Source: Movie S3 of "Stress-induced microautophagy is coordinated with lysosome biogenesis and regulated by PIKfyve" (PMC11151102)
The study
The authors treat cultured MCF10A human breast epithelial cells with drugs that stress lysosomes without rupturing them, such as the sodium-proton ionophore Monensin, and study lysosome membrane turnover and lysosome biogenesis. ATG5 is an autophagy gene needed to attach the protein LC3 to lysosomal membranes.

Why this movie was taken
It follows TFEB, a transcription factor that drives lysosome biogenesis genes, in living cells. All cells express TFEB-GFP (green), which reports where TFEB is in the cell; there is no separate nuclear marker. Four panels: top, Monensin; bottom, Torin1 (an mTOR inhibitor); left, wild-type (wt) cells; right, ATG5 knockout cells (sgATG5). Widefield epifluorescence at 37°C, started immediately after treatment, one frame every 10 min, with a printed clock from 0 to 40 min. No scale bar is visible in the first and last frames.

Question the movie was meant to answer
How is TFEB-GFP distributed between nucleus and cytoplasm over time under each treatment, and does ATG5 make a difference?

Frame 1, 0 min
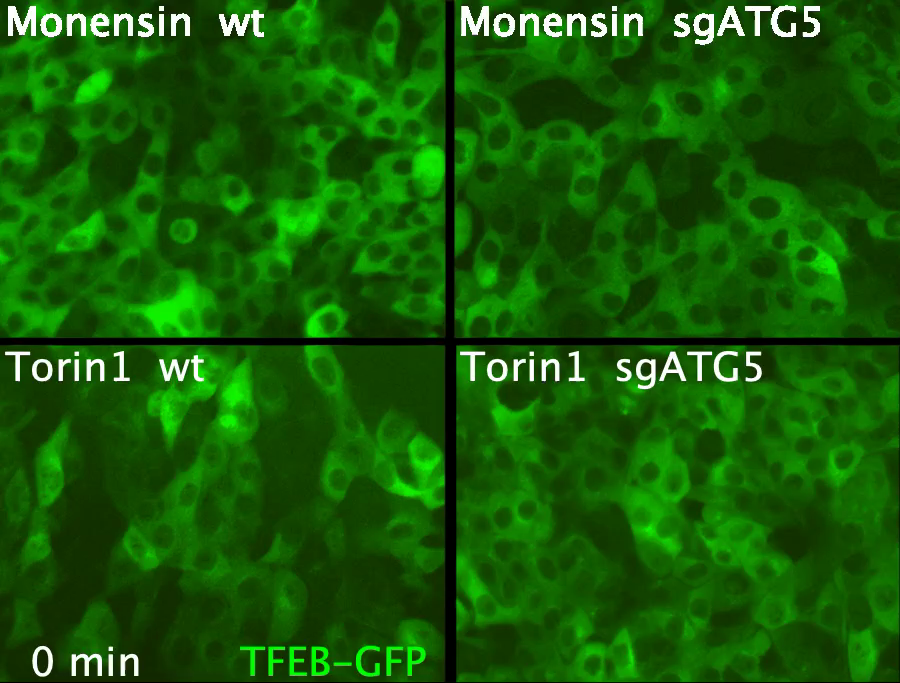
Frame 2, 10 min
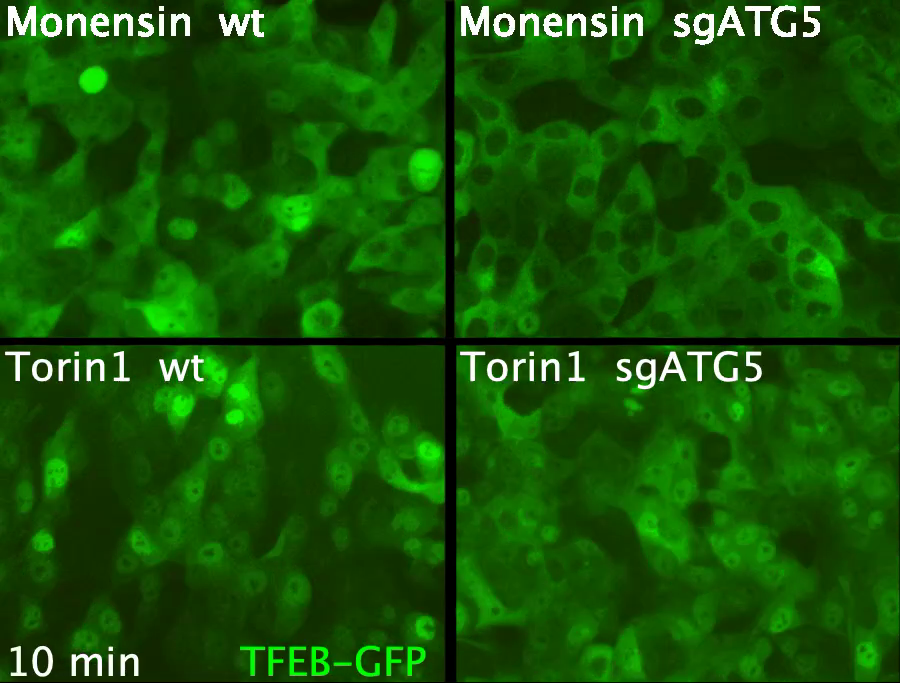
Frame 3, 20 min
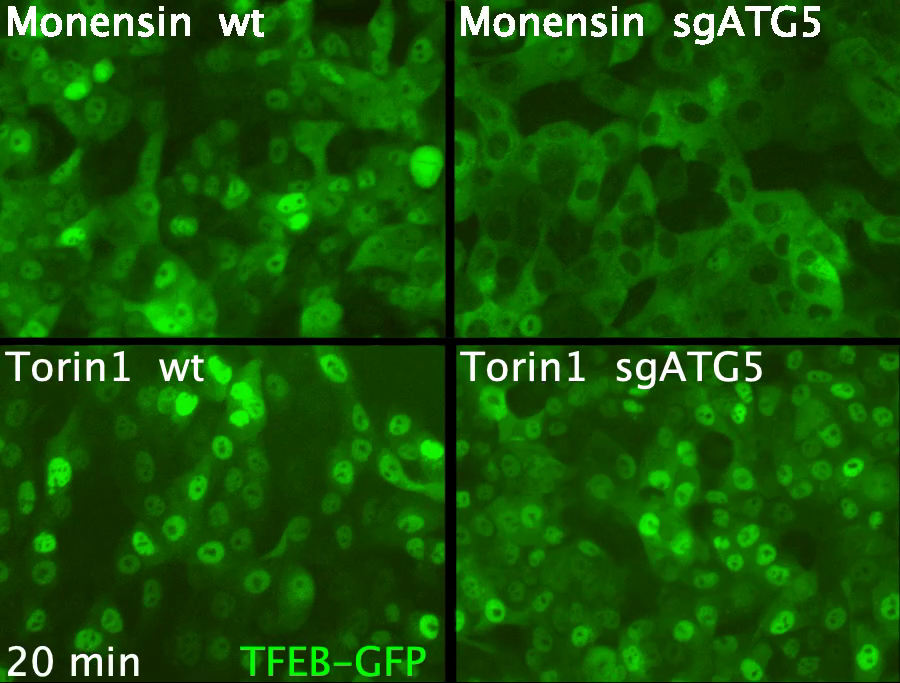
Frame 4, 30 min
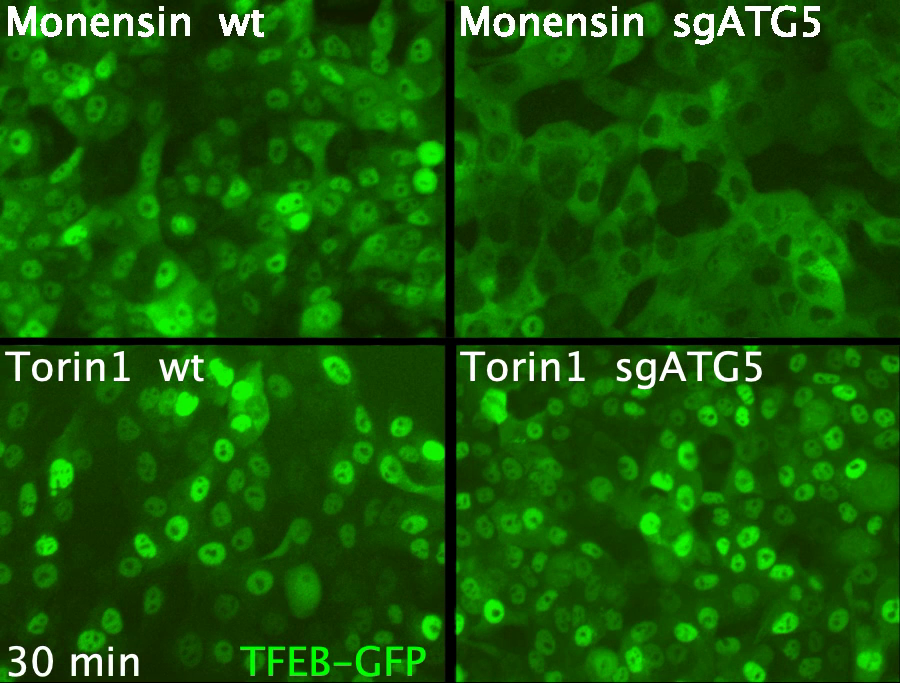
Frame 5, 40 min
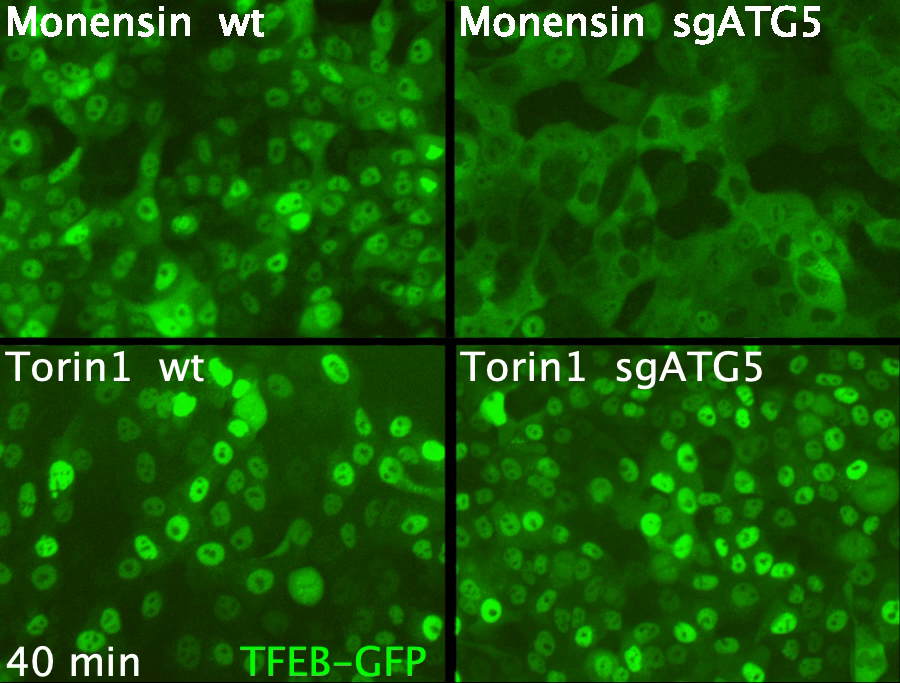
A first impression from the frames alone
ATG5-knockout cells release TFEB under Monensin cell by cell, usually stopping near equalisation. Seen: most knockout nuclei still exclude TFEB at 40 min, but a growing minority fill to about cytoplasmic level beside dark neighbours, and few exceed it. Wild-type nuclei pass through this level between 10 and 20 min and go on to concentrate TFEB. Established: GABARAP conjugation can sequester FLCN-FNIP and so lower TFEB phosphorylation. Inference: the knockout cells may settle at a new balance of import and export, with partial dephosphorylation, rather than simply running the wild-type response slowly. Residual ATG5 in a mixed knockout pool, or an ATG5-independent route such as calcium-calcineurin or altered Rag signalling, would also give this mosaic.

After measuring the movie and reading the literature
Some ATG5-knockout cells still move TFEB nuclear
In one field of cells lacking ATG5, about a quarter of 40 followed nuclei (9-10) filled with TFEB to near the surrounding level during 40 minutes in Monensin while half stayed dark; whether the filled ones then stop is mixed and the movie is too short to tell, and without an untreated control the drug is not proven to be the cause.

The deciding tests are missing: no vehicle-treated knockout, nothing after 40 minutes, no ATG5 or LC3 stain, and one knockout field. What follows is a description of 40 nuclei, not a mechanism.

TFEB normally waits in the cytoplasm and enters the nucleus under lysosomal stress. The authors report that Monensin needs ATG5 for this. The first reader saw some knockout cells respond one by one and thought they stop when nucleus and cytoplasm are equal.

The uneven response is there. In 40 eye-checked nuclei the median nuclear-to-cytoplasmic ratio rose from 0.41 to 0.71; 19 were still clearly dark at 40 min and 9 had reached 0.9 (10 after re-centring). Responders are not clustered and do not depend on TFEB-GFP level. Their nuclear signal itself rises. The first 10 min step is partly a display or haze change.

The stopping point is undecided. Few nuclei exceed equality, 1 to 4 of 40 at 1.2 or more. Of 10 that reached 0.8 early, 5 kept rising, 4 stayed flat, and one rises once its track is corrected. Nuclear gain in fillers halved in the last step, so slowing is possible. One nucleus fills and then fades, perhaps through focus. A delayed wild-type response is also not excluded.

Dependence on Monensin is weakly supported. In Movie S4, Monensin with ConA fills 15% of nuclei against 6% for ConA alone, but AP without Monensin reaches 11% and drifts nearly as far in median (+0.23 against +0.30 in the knockout). The authors' own plot shows these conditions low and similar.

The paper prints the endpoint: Figure 4A has a low knockout median with a tail to wild-type values and beyond, as fold changes over time 0. The text does not discuss it, and I found no time course.

The nearest published result is in ATG7-knockout HeLa cells, where LLOMe drives TFEB into nuclei transiently without ATG8 conjugation, although a TRPML1 agonist does not. What is left as new is the ATG5, non-rupturing, cell-by-cell version. A weak conjugation-independent input is my leading cause at about 40%; residual ATG5 (25%) and handling or spontaneous entry (20%) remain open. FLCN, calcineurin and Rag mechanisms are untested.

Decisive tests: hours of imaging with a nuclear marker and vehicle, then ATG5 and LC3 staining of the same cells, in clonal ATG5 and ATG16L1 knockouts. I score it a modest new case of a known kind.

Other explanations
1) Residual ATG5 in some cells of an edited pool (~25%). For: mosaic independent of position and expression; a minority at WT-like values in Figure 4A. Clonality of sgATG5 is not stated in the passages read. Against: mostly slow intermediate rises; N/C at 40 min is not better fitted by two groups (BIC -3.2 vs 1.4). In its favour, the 10-40 min change mildly prefers two (-13.7 vs -16.9). Untested: ATG5 stain.
2) Handling, imaging or spontaneous entry (~20%). For: AP alone +0.23 in median, 11% >=0.9. Against: ConA alone only +0.10, 6%; Figure 4B shows AP and ConA flat. Untested: vehicle.
3) New steady state near equalisation, as the first reader proposed (~20%; a description that can coexist with any cause). For: 4 of 10 early fillers flat; nuclear gain halved in the last step; only 1-4 of 40 >=1.2. Against: 5-6 of 10 kept rising; Figure 4A tail to ~2.9. Untested: longer imaging.
4) Uniformly delayed WT response: KO at 40 min differs mildly from WT at 10 min (KS 0.26, p=0.03; CV 0.29 vs 0.25) and more from other WT times. Not excluded, as WT tracks are poor.
5) Artefact: haze/display change contributes to the 0-10 min step, and focus could explain cell 44. It does not explain some nuclei brightening beside flat ones; no pixels above 250.

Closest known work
NEAREST: PMC12396377 (opened): ATG7-knockout HeLa, live TFEB-mNeonGreen. LLOMe drives transient nuclear TFEB at 1 h, lost by 5 h, without ATG8 conjugation; a TRPML1 agonist does not. Same: conjugation-deficient cells still admit TFEB. Left as new: ATG5 knockout, a non-rupturing ionophore, and cell-by-cell timing within 40 min, in one field and without vehicle.
PMC11151102 (source, opened): per-cell endpoint spread, Figure 4A.
PMC4896000 (opened at passages): low/medium/high nuclear-TFEB subpopulations under Torin1; no conjugation knockout.
PMC13086666 (opened at passages): SopF completely abolishes TBT-induced TFEB entry; opposite outcome.
PMC11983544 (opened at passages): review of GABARAP/FLCN-FNIP, naming Monensin. Goodwin 2021 (PMC10938568) could not be opened.
PMC6294013 (opened at passages): lysosomotropic drugs and TFEB-eGFP.
PMC11864672 (opened at passages): authors' commentary, no responders mentioned.

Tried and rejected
Position, neighbour clustering, starting TFEB level, nuclear size and starting N/C as predictors of filling: none found. Two-population mixture: not supported at 40 min, mildly favoured for the 10-40 min change. Automatic bright-blob detection: rejected, it scored bright cytoplasm as nuclei. Re-centred tracking: sensitivity check only, favours extremes. Torin1 wt: 29 poorly tracked nuclei, not used. My earlier statement that fillers 'show no slowing' is withdrawn: biased selection and a halved last nuclear step.

